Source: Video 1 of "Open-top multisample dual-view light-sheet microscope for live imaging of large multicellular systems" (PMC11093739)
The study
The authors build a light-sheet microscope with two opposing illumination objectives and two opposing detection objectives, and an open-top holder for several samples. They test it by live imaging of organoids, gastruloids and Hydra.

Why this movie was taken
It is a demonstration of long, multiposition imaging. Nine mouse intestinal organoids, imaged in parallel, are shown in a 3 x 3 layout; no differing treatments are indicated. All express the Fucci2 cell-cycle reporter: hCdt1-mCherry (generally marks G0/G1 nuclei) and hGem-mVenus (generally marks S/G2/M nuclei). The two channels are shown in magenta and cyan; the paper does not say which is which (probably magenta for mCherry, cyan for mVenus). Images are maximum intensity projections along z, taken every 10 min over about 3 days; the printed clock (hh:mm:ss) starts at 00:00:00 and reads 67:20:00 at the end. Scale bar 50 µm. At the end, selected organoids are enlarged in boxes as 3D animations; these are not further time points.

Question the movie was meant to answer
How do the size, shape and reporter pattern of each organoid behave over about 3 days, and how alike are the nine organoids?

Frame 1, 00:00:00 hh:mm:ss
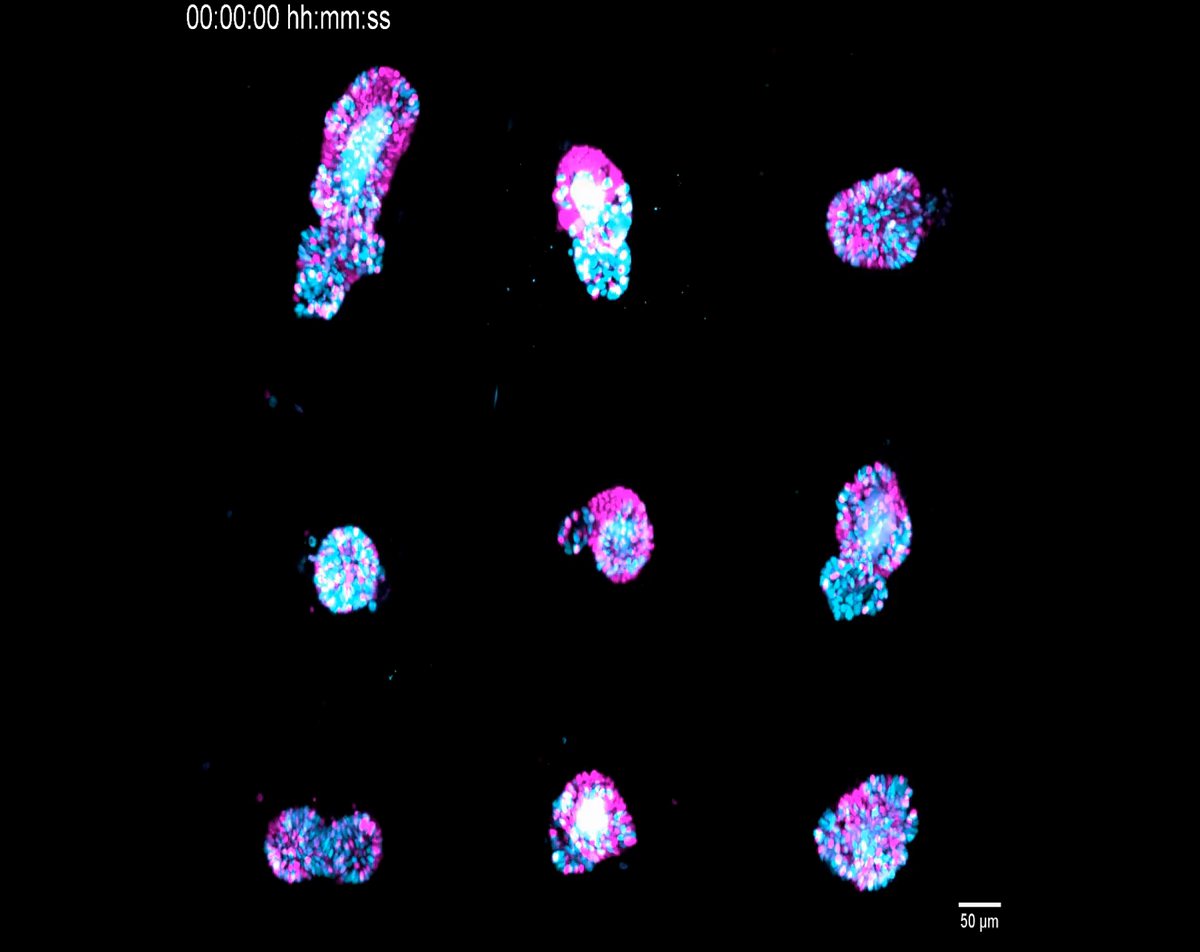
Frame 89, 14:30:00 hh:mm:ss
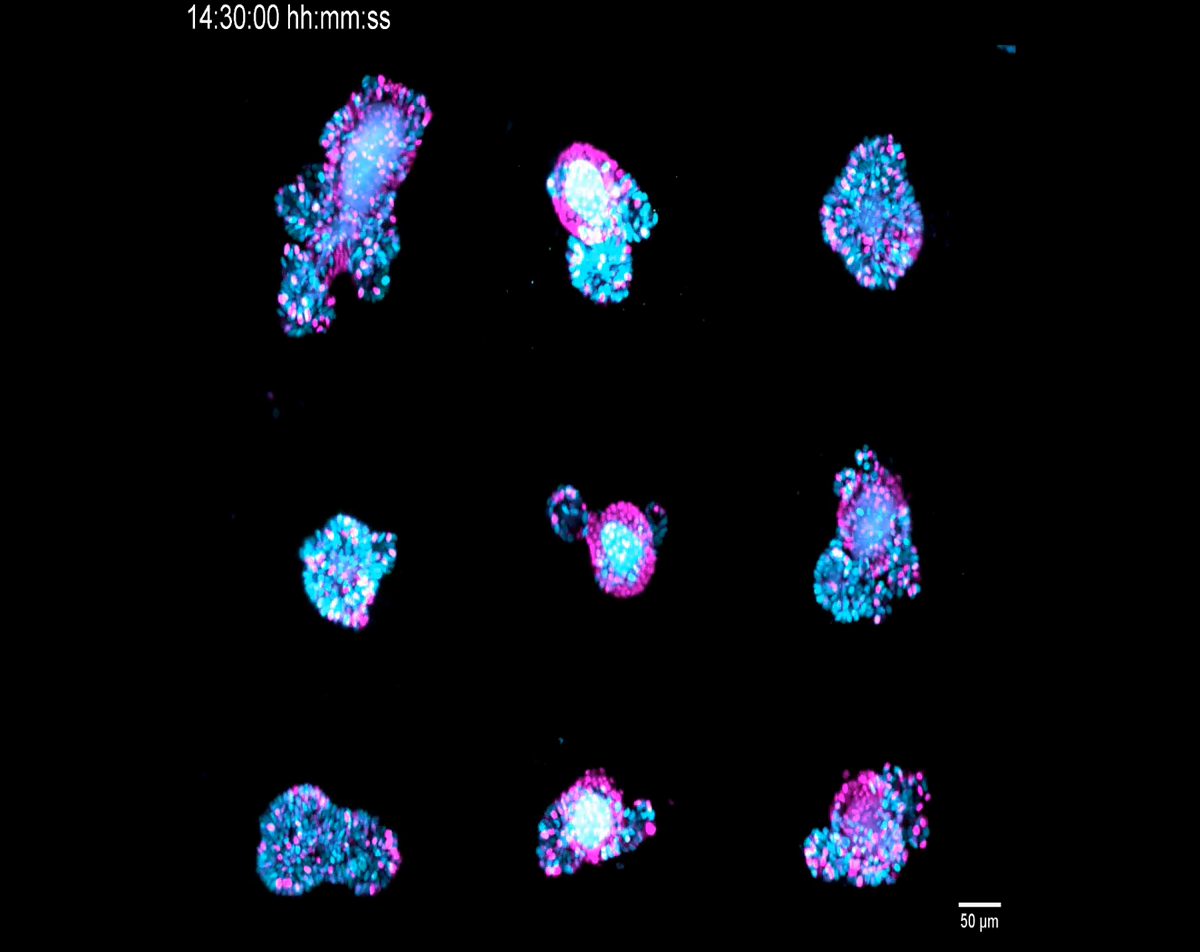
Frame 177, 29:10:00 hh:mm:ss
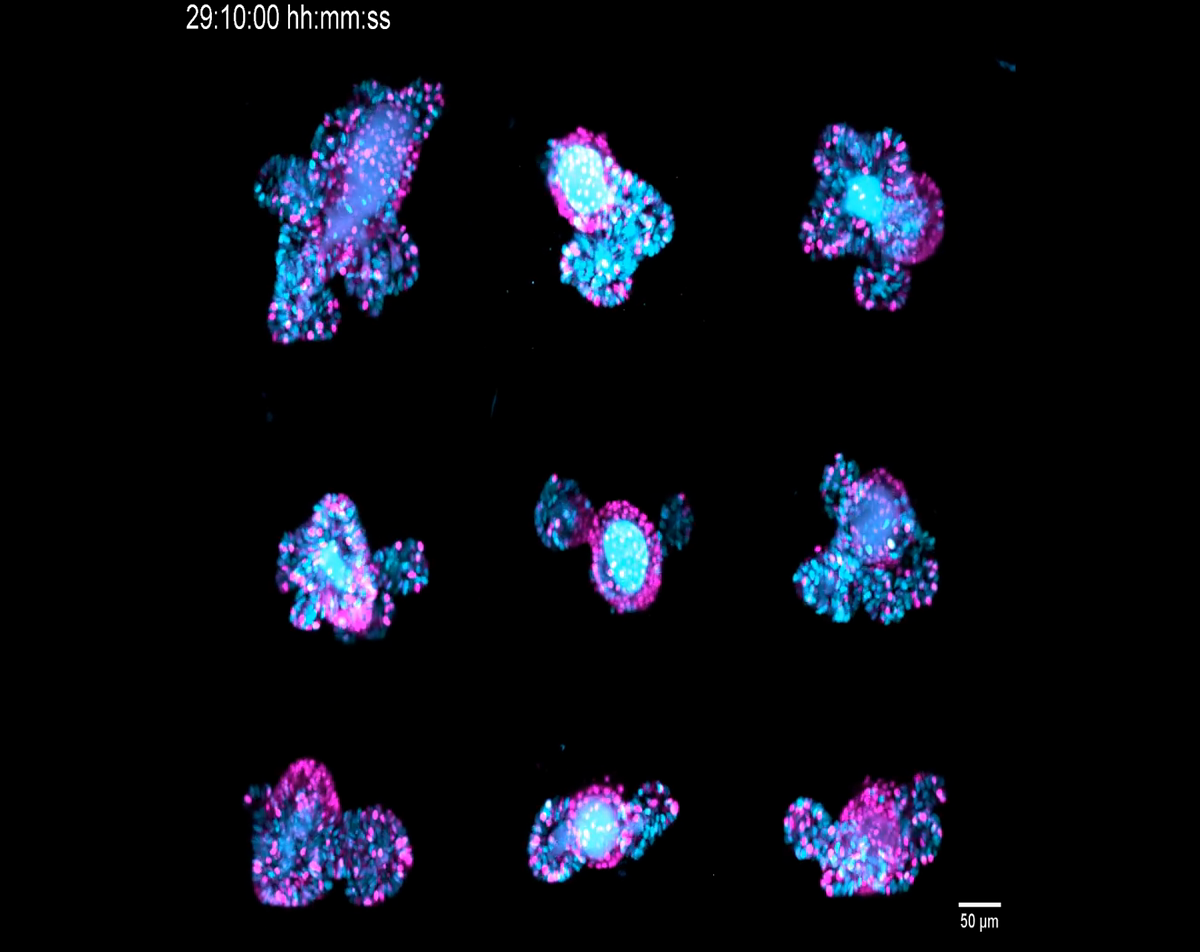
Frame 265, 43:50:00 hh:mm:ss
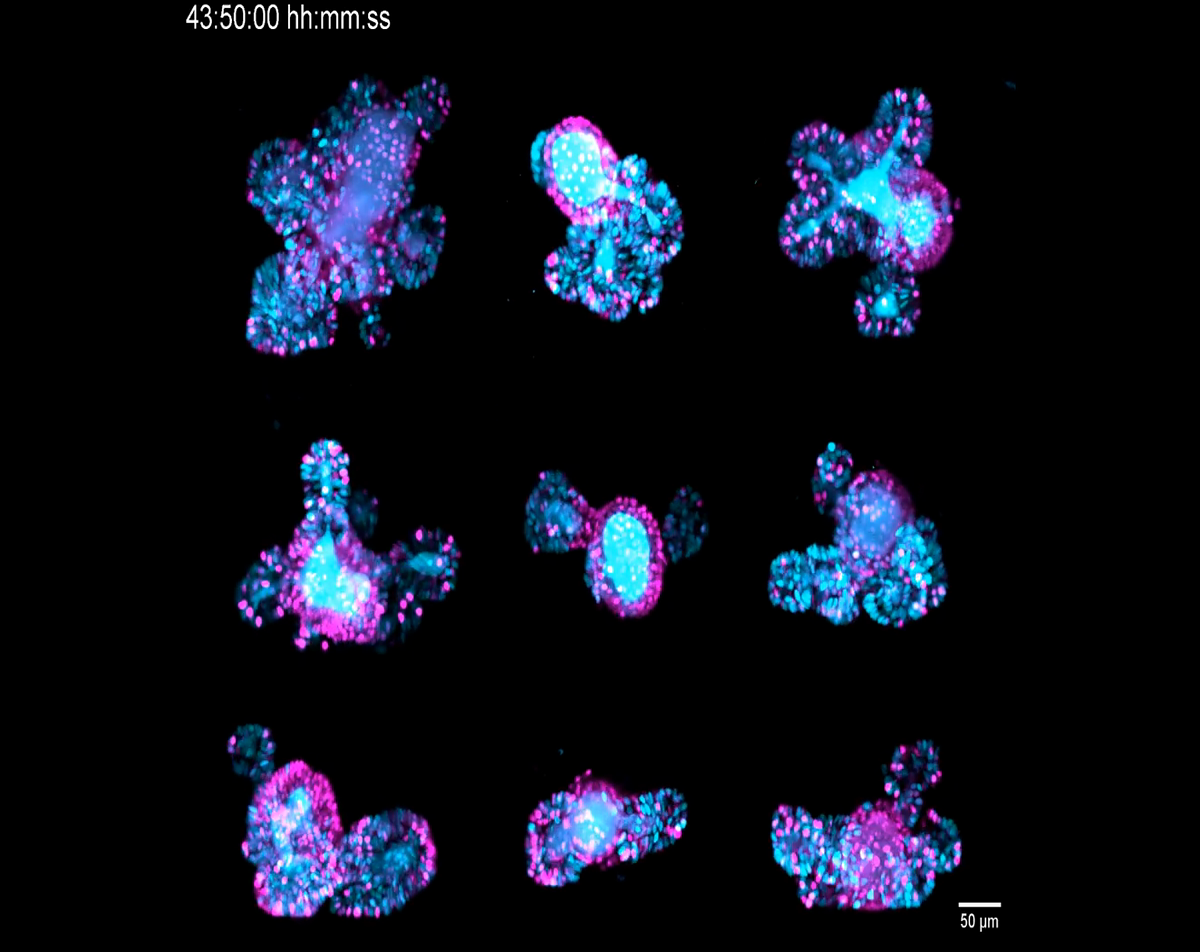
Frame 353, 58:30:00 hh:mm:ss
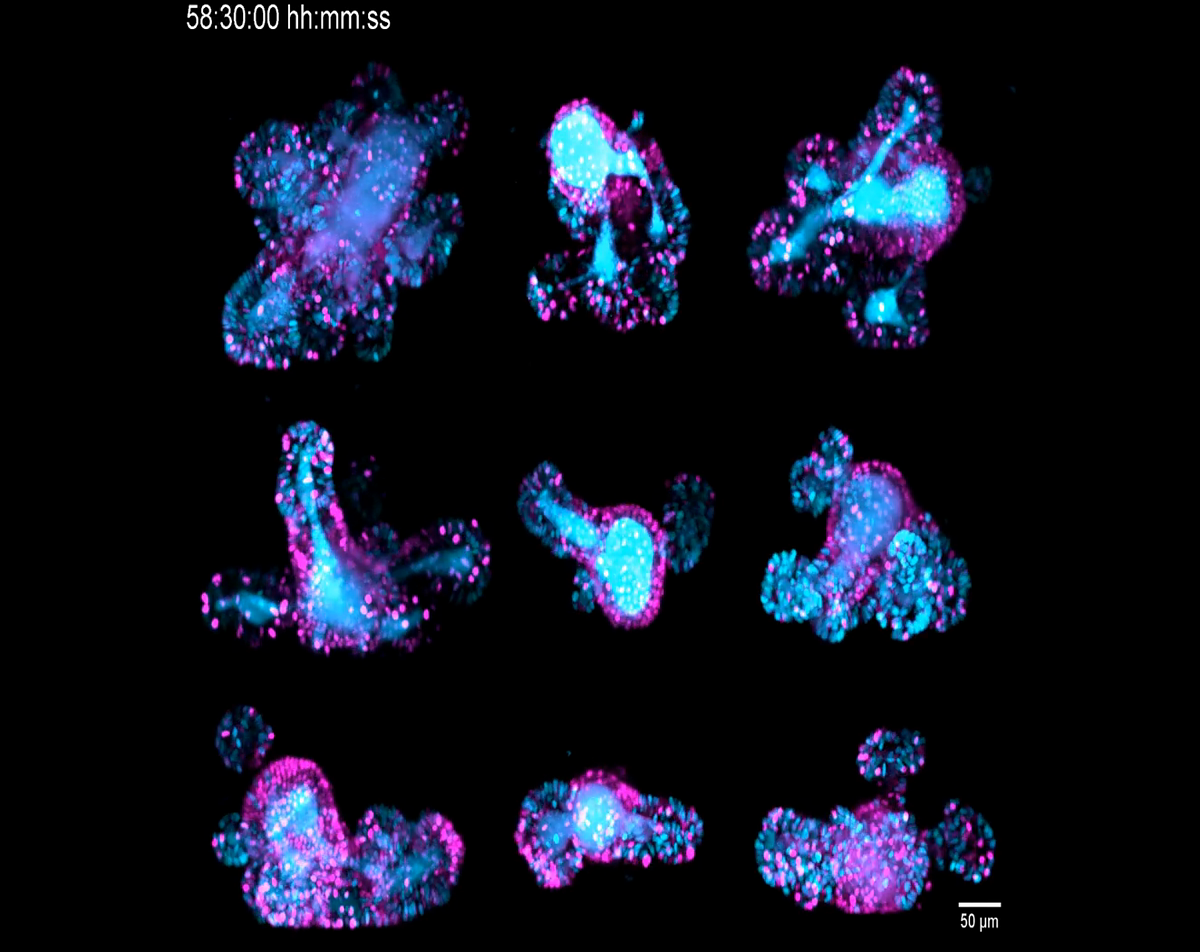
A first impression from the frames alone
Three separate unpartitioned organoids share an hGem-rich swing before breaking symmetry. Frames: these organoids lean toward mixed or hCdt1 states at first, become hGem-rich by about 13 h, then form coherent hCdt1 patches at about 17 to 29 h. They end with the largest fold growth. Partitioned neighbours keep hCdt1-rich bodies throughout. Inference: a shared disturbance may have partly synchronised S-phase entry, and only epithelium without a villus-like domain can respond as a whole. Alternatively, these organoids are simply younger. The order of swing then symmetry break raises the possibility that a round of near-synchronous division sets up the first differentiated patch.

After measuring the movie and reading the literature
Some gut organoids restart cycling together after mounting
In five of nine mouse gut organoids filmed together, three unpatterned and two already patterned, the S/G2 cell-cycle marker was low relative to the G1 marker at about 5 h and high at about 13 h, which may be a shared reaction to being moved into new medium, though that cause was not tested.

What cannot be tested comes first: one run, no staggered mounting, no EdU, no lineages. Cause and cell-by-cell mechanism are therefore inferred.

The first reader saw three organoids without a villus-like body become hGem-rich near 13 h and then form hCdt1 patches, and proposed that only such tissue responds as a whole. The swing is present in 3 of 3: hGem-dominant nuclei rise between 8 and 13 h to 0.68-0.87, from an edge trough at 4-6 h. In the bilobed organoid summed hGem rises 2.6-fold and then falls by a fifth. These three also grow most.

The restriction to them fails. An automatic edge measure on all nine finds a large swing in 5 of 9, including two already partitioned organoids, and no later window in any organoid reaches the same size. The lower bud of the middle-right organoid halves its hGem signal by 6 h and recovers by 13-14 h. Equally, the response is not universal: four organoids show little or none, the five partitioned crops do not correlate among themselves, and a clear initial fall is seen in only a minority of crypt-like sectors in four of the five. Fading hCdt1 contributes, especially in the large upper-left organoid, whose summed hGem rises by only about a quarter.

A shared cause is available. Organoids were moved from IntestiCult into fresh Matrigel and ENR with Wnt3a-conditioned medium. Stalling and loosely joint re-entry into the cycle would fit, most visible where most cells are proliferative. Shared age remains a rival, since all three unpartitioned organoids respond against two of six others.

The proposal that a division round sets up the first patch is not supported. The order is right in two organoids and looser in the third, but the sectors that later became the patch were already richer in hCdt1 than the rest at the 12.5 h peak in 2 of 3, and a partitioned organoid swings while keeping its older hCdt1 sector. Sectors are not lineages, so this weighs against the idea without excluding it.

The paper shows the bilobed organoid only at 0, 33:40 and 67:30 and plots hCdt1 of tracked cells; Extended Data Fig. 5 gives image quality. The nearest opened source, a review, reports circadian WNT control of division in mouse gut organoids; the primary paper was not open. What is left is a modest new case of partial synchrony, mainly a caution about the first day of such recordings.

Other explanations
1. Only unpartitioned epithelium can respond (first reader). For: 3 of 3 respond against 2 of 6; their nuclear shifts are clearest. Against: (0,0) and (1,2) exceed or approach them and the (1,2) bud has a swing of 1.26 in similar phase. As an absolute rule about 0.05; as a tendency it stays open.
2. Shared developmental age. For: the three are fastest growing and form their hCdt1 body in the movie. Against: two partitioned organoids share the timing. About 0.15.
3. Circadian gating set by the medium change. For: mouse gut organoids are reported to divide under circadian Paneth-cell WNT control. Against: no second cycle of similar size in later windows. About 0.08.
4. Imaging effect (bleaching, display, saturation, projection). For: falling hCdt1 in most organoids, log ratios inflated at low hGem. Against: 2.6-fold rise then fall of summed hGem in (2,0), with differing courses in the same run. About 0.12 as the main cause.
5. A synchronous division round sets the first patch. For: order. Against: patch sectors were already hCdt1-richer at the peak in 2 of 3 organoids, and (1,2) swings while keeping an older hCdt1 sector. Edge sectors are not lineages, so not excluded; about 0.07. It can coexist with 1 to 3.

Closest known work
Nearest opened: PMC10128966 (review, passages), stating that in murine intestinal organoids Paneth cells secrete WNT diurnally and so control progenitor division in a circadian manner. Same: collective timing of division in mouse gut organoids. Left as new: a single rise near 13 h after imaging starts, in 5 of 9 organoids of mixed patterning.
PMC5423461 (Matsu-Ura et al. 2016, source of that statement): attempted, not open; anything beyond the review's sentence is unchecked.
PMC4142732 (PER2::LUC rhythms in mouse intestinal organoids): abstract opening only; clock reporter, not cell-cycle phase.
PMC6544541 (recalled as Serra et al. 2019, reference 2 of the supplement): attempted, not open; overlap untested.
PMC11999871 (mechanochemical bistability): abstract opening only; crypt shape, not cell-cycle phase.
Collective re-entry into the cycle after a change of growth factors is established knowledge for cultured cells.

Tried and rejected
Went against my reading: all nine crops share little (mean r 0.18, p about 0.009), five partitioned crops none (-0.06, p 0.72); 4 of 9 organoids lack a clear swing, and initial falls are patchy. My first statement that the patch site of (2,0) was hGem-rich at 12 h was too simple and is withdrawn: relative to the rest it was hCdt1-richer. The (2,0) patch sectors include the right tip, an older hCdt1 area, so this too is coarse.
Whole-mask intensity is affected by lumen glow and saturation, so edge, blob and crop measures were used. Blob counts show no step marking a burst of divisions, but crowding makes this weak. A sustained rhythm is not supported. Lineages, EdU and mitosis counts cannot be done. Crops are fixed boxes; decoded frames are 20 min apart.

